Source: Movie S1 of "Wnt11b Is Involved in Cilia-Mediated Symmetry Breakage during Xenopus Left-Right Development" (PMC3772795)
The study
The authors lower or raise the signalling ligand Wnt11b in Xenopus embryos and examine left-right development. One focus is the gastrocoel roof plate (GRP), a transient ciliated epithelium whose motile cilia move extracellular fluid.

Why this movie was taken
To follow fluid movement over the GRP. Fluorescent beads were added to stage 17 dorsal explants, mounted dorsal side down and viewed from the ventral side, anterior up. Three panels, left to right: uninjected control (uninj.); Wnt11b morpholino, which blocks Wnt11b translation (Wnt11bMO); Wnt11b DNA, which overexpresses it. The opening frame is bright field; dashed lines outline the GRP. Later frames show processed bead tracks on black, not cells: each trail covers 25 s, coloured from green (start) to red (end), so it gives a bead's direction and its length reflects speed. The printed clock gives the 25 s window. Recorded at 2 frames per second, 500 frames in total, played at 40x real time. Scale bars 50 µm. Left and right are not labelled in the frames supplied.

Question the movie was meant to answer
How do beads move over the GRP, in what direction and how fast, and does this differ between the three conditions?

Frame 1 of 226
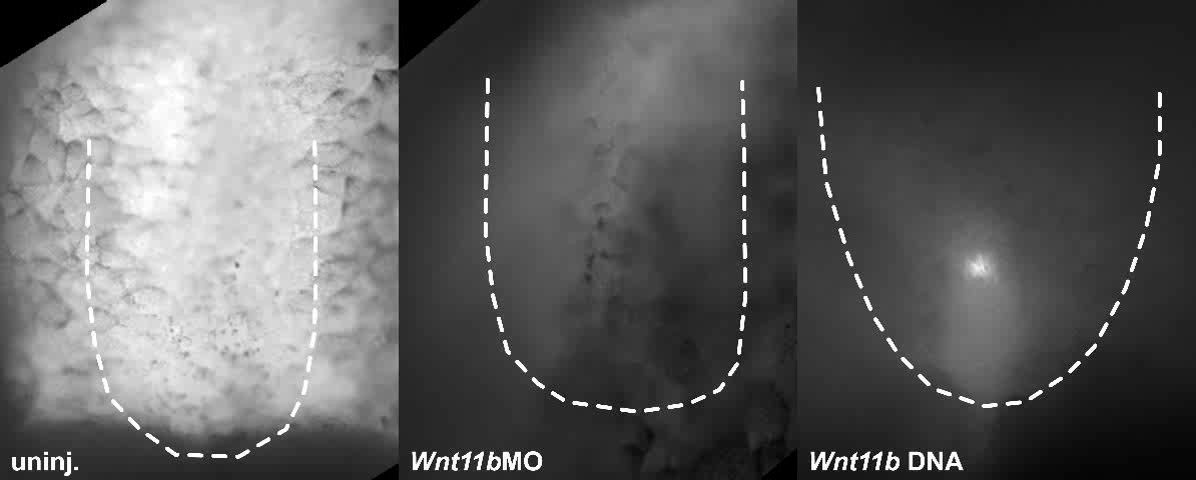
The gastrocoel roof plate (GRP) is a sheet of small, mostly monociliated cells lining the roof of the archenteron at the posterior end of the notochord. In normal Xenopus embryos, its central cells place their motile cilia toward the posterior of the cell surface and tilt them. Each rotating cilium then sweeps further from the surface in one direction than the other, and together they push fluid toward the embryo's left. Larger endodermal cells flank the plate, and the cells at its margins are thought to sense the flow, lowering the Nodal inhibitor Dand5 (Coco) on the left so that the Nodal cascade starts there.

The beads will test whether this output survives when Wnt11b is reduced or overexpressed. Wnt11b could affect the tissue's shape through convergent extension, cilia formation, or the planar polarity that aligns the cilia; bead motion alone cannot fully separate these.

For now the movie shows only anatomy. In the control, large, clearly bounded cells border a finer-textured plate. The plate in the Wnt11b DNA explant is outlined as a broader, more tapering area, perhaps reflecting altered morphogenesis, but cell borders there are too blurred to judge. Cilia are not resolved, and no flow can be read yet in any explant.

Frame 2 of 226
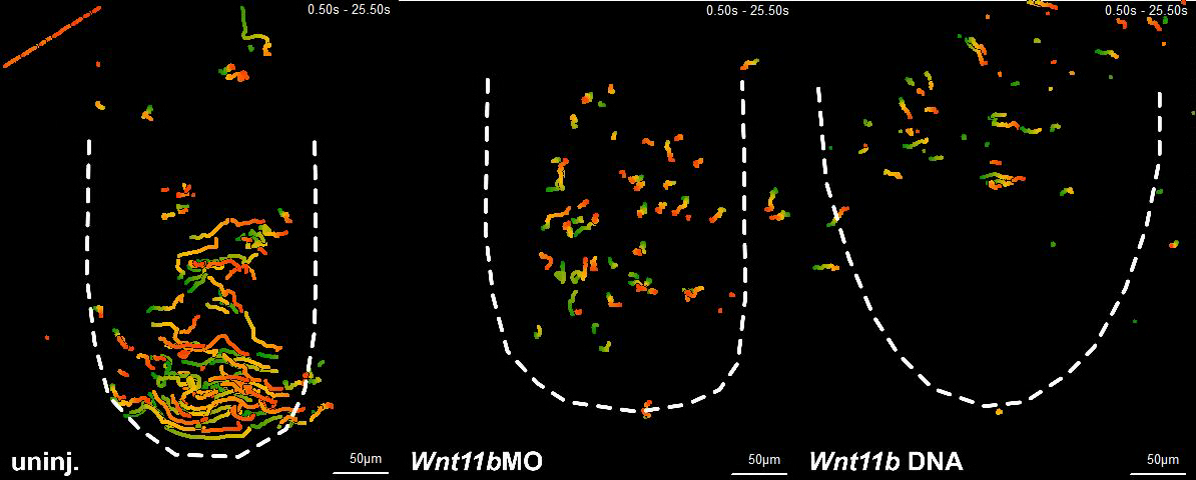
The control GRP is driving a sustained, directed flow. Over 25 s many beads cross its posterior half on long, roughly parallel paths, some about 50 µm or more, which implies around 2 µm/s or more. Most start-to-end sequences run toward the same side, which should be the embryo's left in a ventral view with anterior up. Beads in the middle of the plate also travel tens of micrometres, but along bent, less parallel paths, while the few over its front barely move. Tilted cilia probably act together most uniformly at the back; mid-plate motion could reflect less aligned cilia or fluid drawn around the posterior current.

In the Wnt11b morphant, beads make short, crooked paths and no control-like stream. In the half toward the control's upstream side they share no heading, as expected from Brownian motion plus weak or uncoordinated stirring. In the other half they tend to creep posteriorly and away from the control's outflow side at about 0.5 µm/s, so the fluid is not simply still. Wnt11b overexpression also leaves mostly short paths, but its anterior beads share a slow drift, under 1 µm/s, toward the control's side; the posterior plate has almost no tracked beads, so flow there is untested.

Both too little and too much Wnt11b therefore appear to impair flow. Misoriented cilia would explain this, but so would short, sparse or immotile ones.

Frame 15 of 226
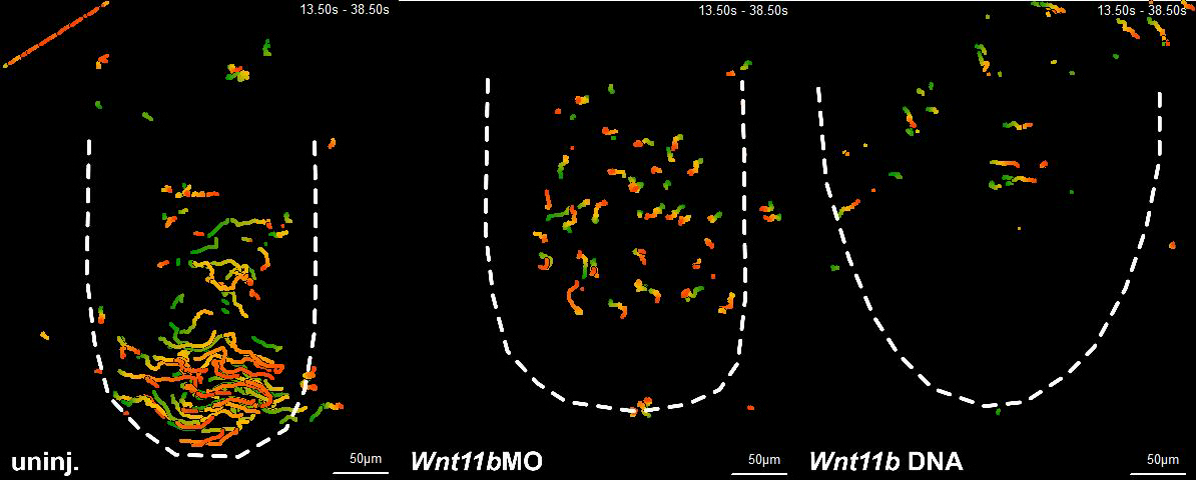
The control GRP keeps pumping steadily. As the window advances 13 s, new parallel paths toward the same side replace older ones over its posterior part, so the flow is not a transient left over from adding the beads. Cilia there are probably beating continuously with a shared tilt. In mid-plate, several paths age without replacement, which more likely means beads leaving the tracked layer than cilia stopping. Near the front of the plate one bead now advances about 20 µm toward the same side in roughly 8 s, so directed motion reaches that far, although few beads there show it.

In the morphant, beads are still plentiful over the anterior and middle plate but make short, bent excursions. Headings are mixed in the half toward the control's upstream side; in the other half a slow drift, roughly 0.5 µm/s, runs posteriorly and opposite to the control flow. Transport is therefore weak and misdirected there, not merely unsampled. The Wnt11b-overexpressing plate shows anterior paths extending toward the same side as in the control, suggesting some local directed pumping survives. Its posterior plate, where most control tracks lie, remains almost bead-free and therefore untested. The two windows share 12 s, so they are not independent samples.

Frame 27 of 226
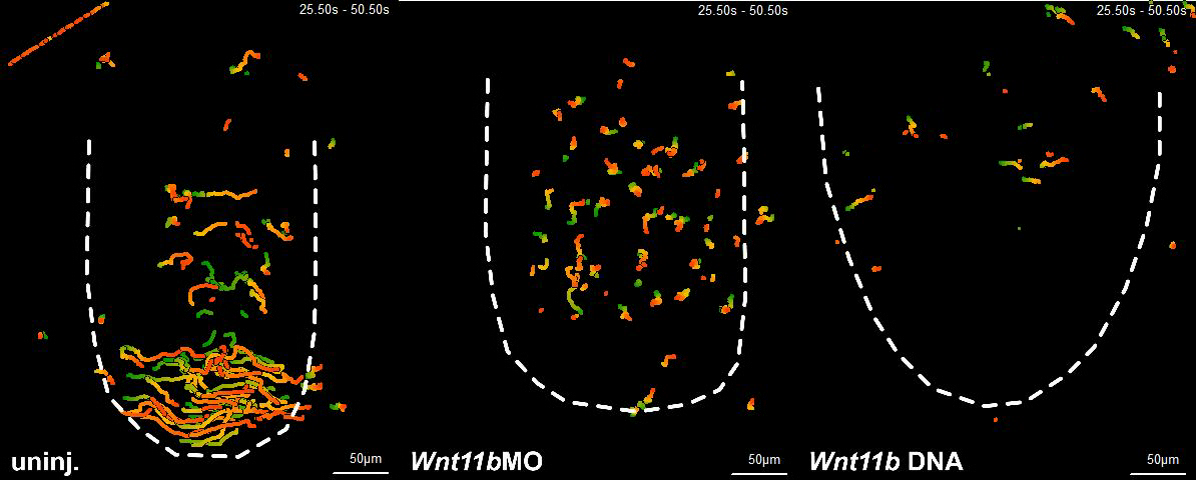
The control GRP keeps its cilia-driven flow running in one direction. This window no longer overlaps the first one, so it is a fresh sample, and beads again cross the posterior plate on long, mostly parallel paths toward the same side. The bead near the front of the plate has sped up, covering about 35 µm toward that side in 7 s, so fast directed motion is not confined to the back. New beads also enter the middle of the plate and move mainly that way, some along curved paths. This supports bead loss rather than stopped cilia as the cause of the earlier gap, and suggests less uniform pumping there. Beads just past the far margin hardly move, so the flow seems to fade beyond the plate.

Morphant beads still make short excursions and form no stream, and the few posterior ones now tracked also move little. The half toward the control's outflow side keeps its slow shared creep posteriorly and toward the control's upstream side, while the other half shows no common heading.

With excess Wnt11b, anterior beads still creep toward the control's side at roughly 1 µm/s or less, probably reflecting residual directed pumping; the posterior plate remains untested.

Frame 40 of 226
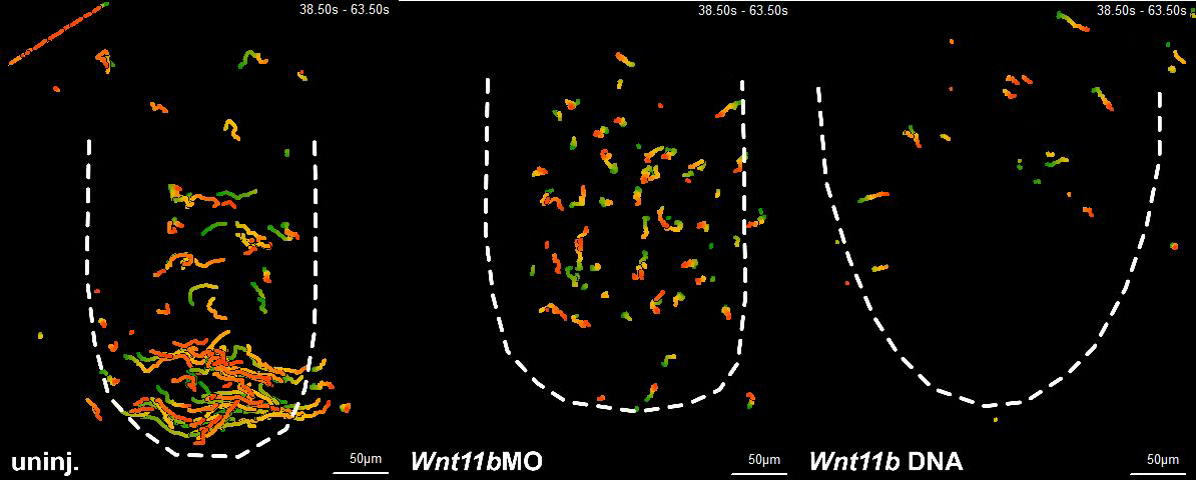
The control GRP keeps driving flow toward the same side, now for about a minute, as expected from continuously beating cilia with a stable shared tilt. Fresh long paths keep filling its posterior band, but the mid-plate is less orderly: one bead curves before heading with the flow, another goes mainly posteriorly, and a third moves directly across. On balance mid-plate beads still travel toward the outflow side, so they probably feel a weaker or less aligned local push plus fluid circulating around the posterior current.

The morphant plate still produces no control-like stream. At its anterior margin one bead creeps about 30 µm opposite to the control direction, and it is not alone: beads across that half of the plate share a slow posterior and opposite drift of about 0.5 µm/s. This is therefore not simply a slower version of normal flow; locally misdirected beating or a slow bulk circulation could explain it better than diffusion alone.

With excess Wnt11b, beads still inch toward the control's side, one near the upstream margin at about 1 µm/s, while two central anterior paths age with little extension and other beads drift obliquely posteriorly. Motion there is slow but keeps a shared direction; the posterior plate remains untested.

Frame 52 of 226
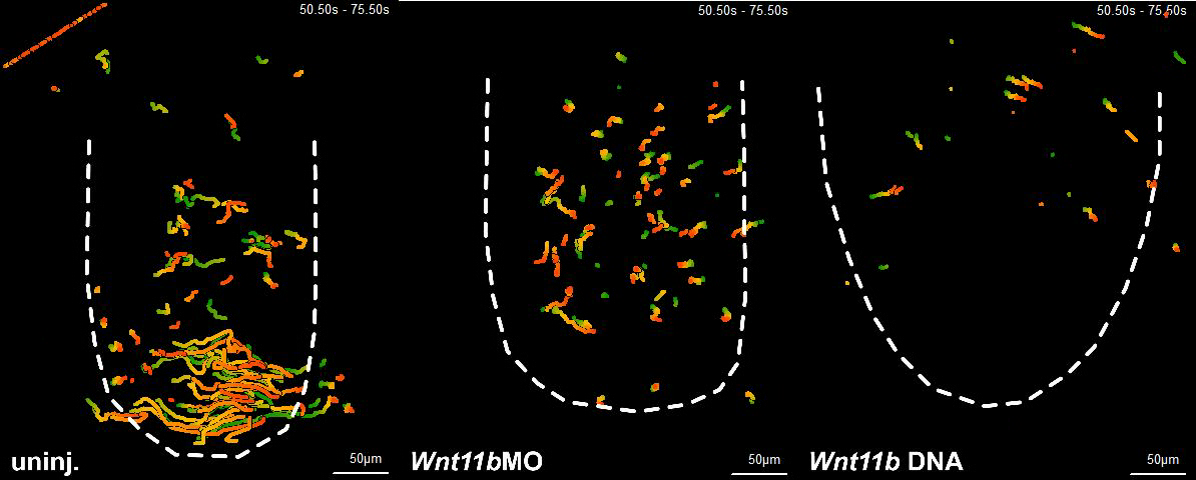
The control GRP keeps its posterior current running, and the current also draws in fluid from outside the plate. A bead beyond the margin upstream, presumably the embryo's right, enters the posterior band and joins the sideways stream. At the band's anterior edge, one bead runs forward, then turns sharply back toward the band. Such bending fits fluid circulating around a strong local pump, while mid-plate beads still wander or turn posteriorly.

The morphant plate is unchanged: many beads, short paths and no control-like stream. Its half toward the control's outflow side keeps creeping posteriorly and opposite to the control flow at about 0.5 µm/s, while the other half moves without a common heading.

With excess Wnt11b, a bead near the upstream margin keeps advancing about 1 µm/s toward the control's side, and a small anterior group extends the same way. Beads outside the plate show a similar oblique drift, so slow bulk flow could contribute alongside residual ciliary pumping. The posterior plate remains almost bead-free, so its pumping is still untested.

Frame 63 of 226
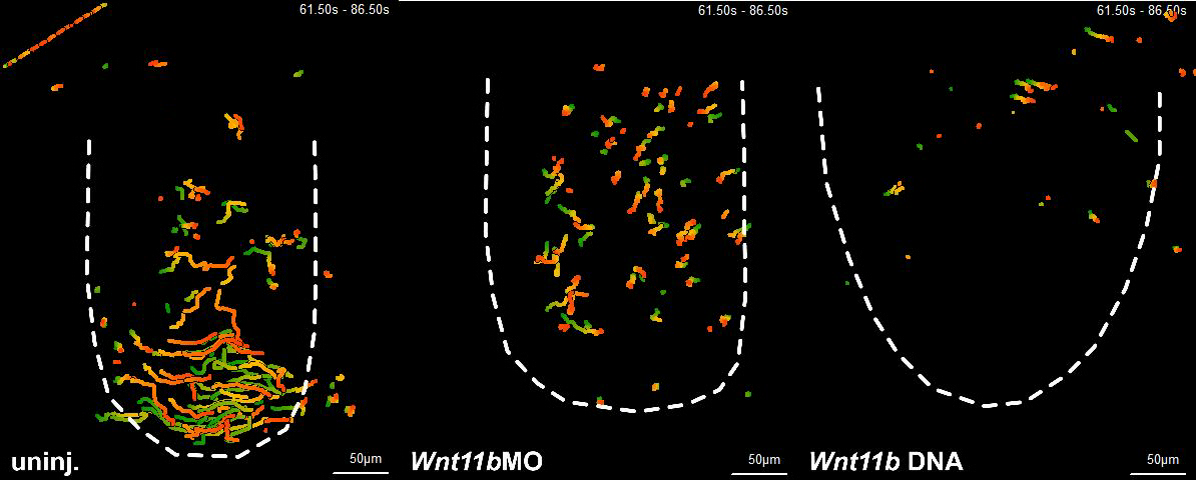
The control GRP keeps its posterior current running, and the fluid in front of it is clearly being stirred. Fresh beads enter from the upstream side, presumably the embryo's right, and run across the band as older paths age out. One mid-plate bead travels posteriorly about 50 µm in roughly 10 s and reaches the band's anterior edge, while a neighbour moves forward, away from it. Opposed motion this close together fits recirculation feeding a local pump. Mid-plate fluid is therefore not always slow, though its direction remains less uniform, and this could reflect flow driven from behind as much as local cilia.

The morphant plate still gives only short paths and no crosswise stream. Beads in the half toward the control's outflow side now lie on many oblique, similarly oriented paths, all creeping posteriorly and toward the control's upstream side at roughly 0.6 µm/s. Weak misdirected beating or a slow bulk circulation could carry them.

With excess Wnt11b, the anterior group still creeps toward the control's side, but the upstream bead's track has aged with little extension, so its advance was not sustained or it left the tracked layer. The posterior plate remains untested.

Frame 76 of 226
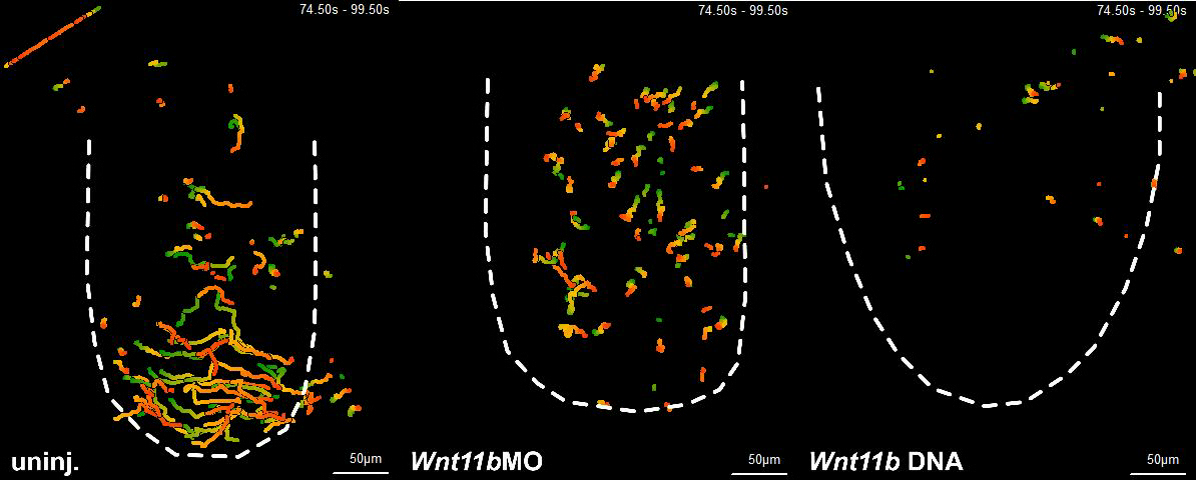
The control GRP now shows fluid recirculating into its posterior pump. The bead last seen running posteriorly from mid-plate has entered the band and been swept toward the outflow side. The neighbour that was moving forward has arched across the midline and begun turning back. One anterior bead darted about 35 µm toward the outflow side in about 5 s, then its track stopped extending. Anterior flow is therefore not always weak, perhaps because brief eddies or scattered aligned cilia push beads there.

The morphant plate still lacks a stream. One lateral bead makes a longer oblique excursion posteriorly and toward the control's side, which its neighbours do not share, suggesting local stirring. In the opposite half, most beads instead keep drifting posteriorly and toward the control's upstream side at about 0.7 µm/s. The few newly tracked posterior beads barely move.

With excess Wnt11b, the anterior group's paths are ageing and shortening, and several newly tracked mid-plate beads hardly move. This weakens the case for sustained residual pumping; the posterior plate remains untested.

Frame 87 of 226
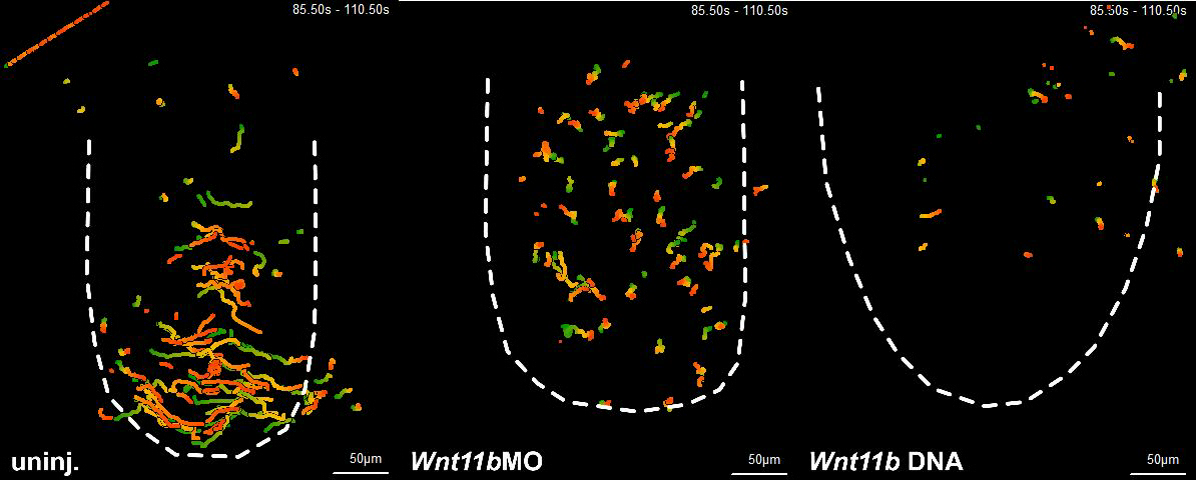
The control GRP now moves fluid toward the outflow side through its middle as well as its posterior band. Several fresh mid-plate paths near the midline run mainly that way, one for more than 40 µm, and their shared heading suggests cilia there help push, although fluid circulating around the posterior pump could contribute. The bead that had arched across the midline completed its turn and ran posteriorly toward the band, then stopped extending. In the band, beads on the upstream side sweep obliquely along the posterior rim, while one near the midline makes a tight tangle, probably from local swirling or brief trapping among cilia.

The morphant plate still forms no stream, but its beads do more than jostle: in the half toward the control's outflow side, most drift posteriorly and opposite to the control flow at about 0.7 µm/s. With excess Wnt11b, one mid-plate bead steps about 15 µm toward the control's side and stops, and a newly tracked bead farther posterior barely moves. Isolated steps like this do not show sustained pumping, and the most posterior plate remains untested.

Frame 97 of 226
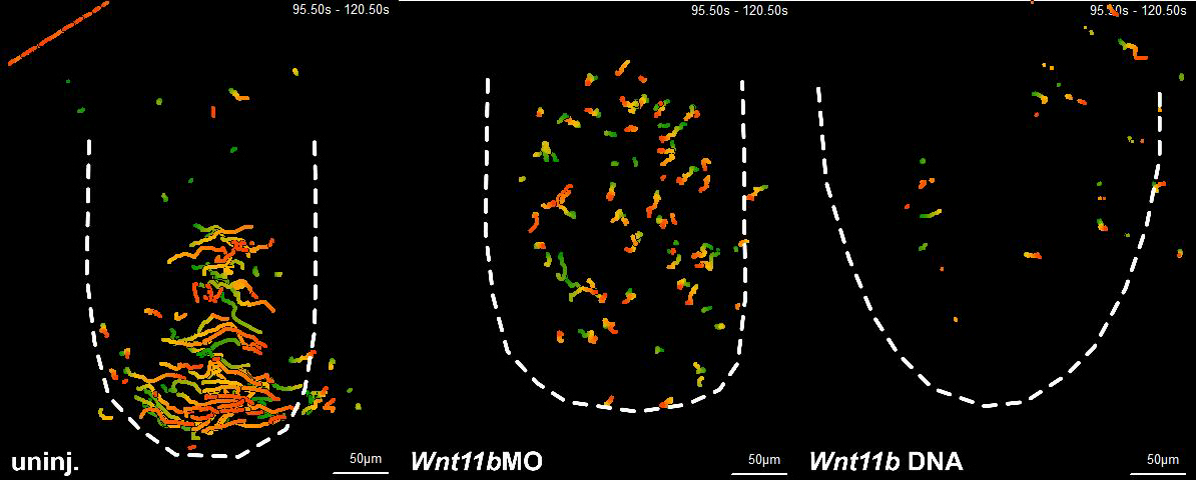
The control GRP keeps pumping toward the outflow side, and its posterior band has become denser with fresh, closely parallel paths near the midline, consistent with many cilia there beating with a shared tilt. Just anterior to the band, several beads arch forward, then bend posteriorly as they cross the midline, so local streamlines curve without reversing the net transport. Longer mid-plate paths also keep extending toward the outflow side, supporting directed flow there. Yet one midline tangle ages in place, and new beads make short, mainly lengthwise movements in the last few seconds, probably local swirling between less uniformly oriented cilia. The most anterior plate shows little new movement.

The morphant still has no control-like stream: a lateral bead's longer excursion is again not shared by its neighbours, while beads in the opposite half keep their slow drift posteriorly and toward the control's upstream side. With excess Wnt11b, the mid-plate bead that had just appeared creeps about 15 µm toward the control's side, so slow transport persists in places. Two beads appear farther posteriorly but leave only dots. They were tracked too briefly to show whether fluid is still there, so posterior pumping remains essentially untested.

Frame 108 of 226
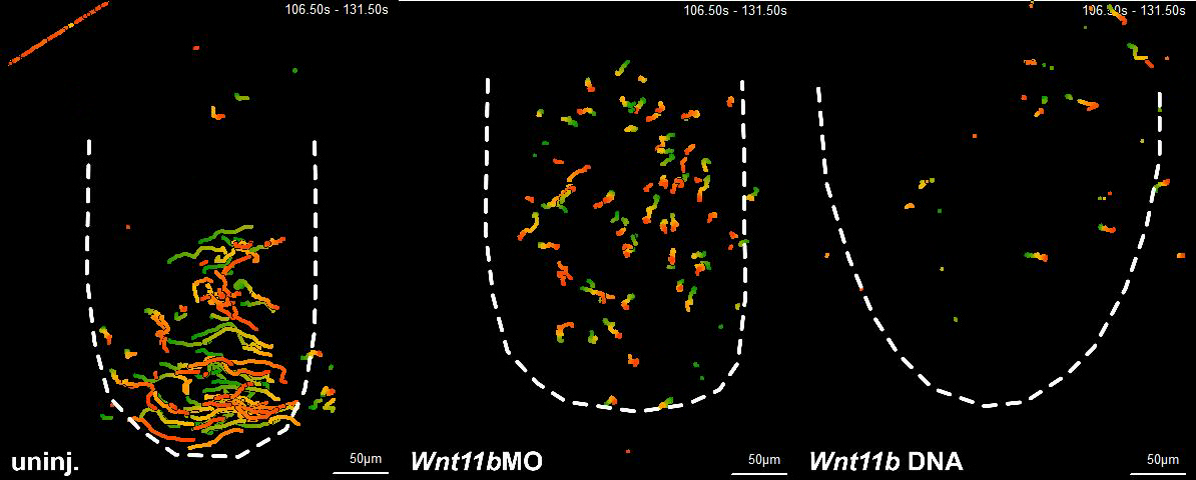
The control GRP keeps pumping toward the outflow side and drawing fluid in from its upstream flank. One mid-plate bead on that flank turns posteriorly and travels roughly 30 µm toward the band, while another near the rim curves posteriorly and then sweeps with the current along the plate's posterior edge. Fluid is thus probably being pulled in to replace what the band pushes away. At the band's anterior outflow corner, a bead hooks posteriorly at the end of its run, as if the stream bends where the cilia's push weakens.

The midline swirl I described is not a lasting trap: over the last few seconds, beads leave it posteriorly and toward the outflow side, though others still tangle there.

The morphant plate still gives short paths and no crosswise stream; the half toward the control's outflow side continues its slow opposite and posterior drift, and the other half has no common heading. With excess Wnt11b, an anterior bead and a mid-plate bead have advanced about 25 and 15 µm toward the control's side over some 20 s, close to 1 µm/s, so slow directed drift continues. The posterior dots gain no path, so flow there remains untested.

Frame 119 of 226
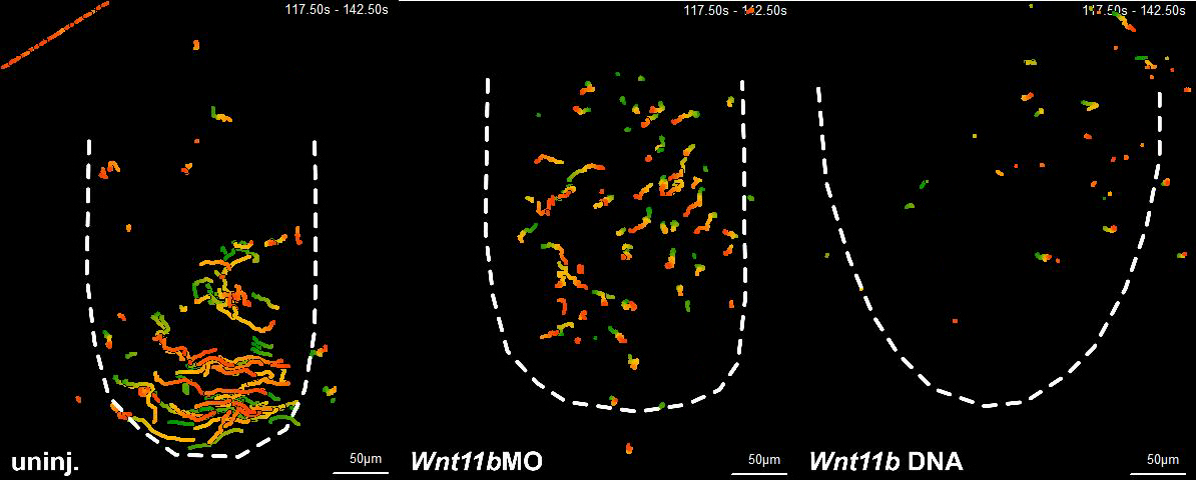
The control GRP keeps feeding its posterior pump from the upstream flank. The bead that was heading posteriorly there covers roughly another 30 µm in about 5 s and appears to turn sideways into the band, supporting inflow that replaces the fluid pushed away. Fresh paths along the band's anterior edge and through its centre show continued crosswise pumping. Just ahead of the band, however, the arching paths age out without replacement, so flow there is now unsampled rather than stopped.

At the mid-plate tangle, new short movements pile up while the path leaving it hooks forward at its end, as expected if local swirling persists beside weaker directed flow. Newly tracked anterior beads make only small excursions.

Morphant beads still form no stream. In the half toward the control's outflow side they drift together, posteriorly and toward the control's upstream side, at nearly 1 µm/s, while a few longer lateral paths on the other flank go their own way, suggesting local stirring. With excess Wnt11b, several newly tracked anterior and mid-plate beads barely advance, so the slow drift seen there is patchy; one new posterior dot tests nothing yet.

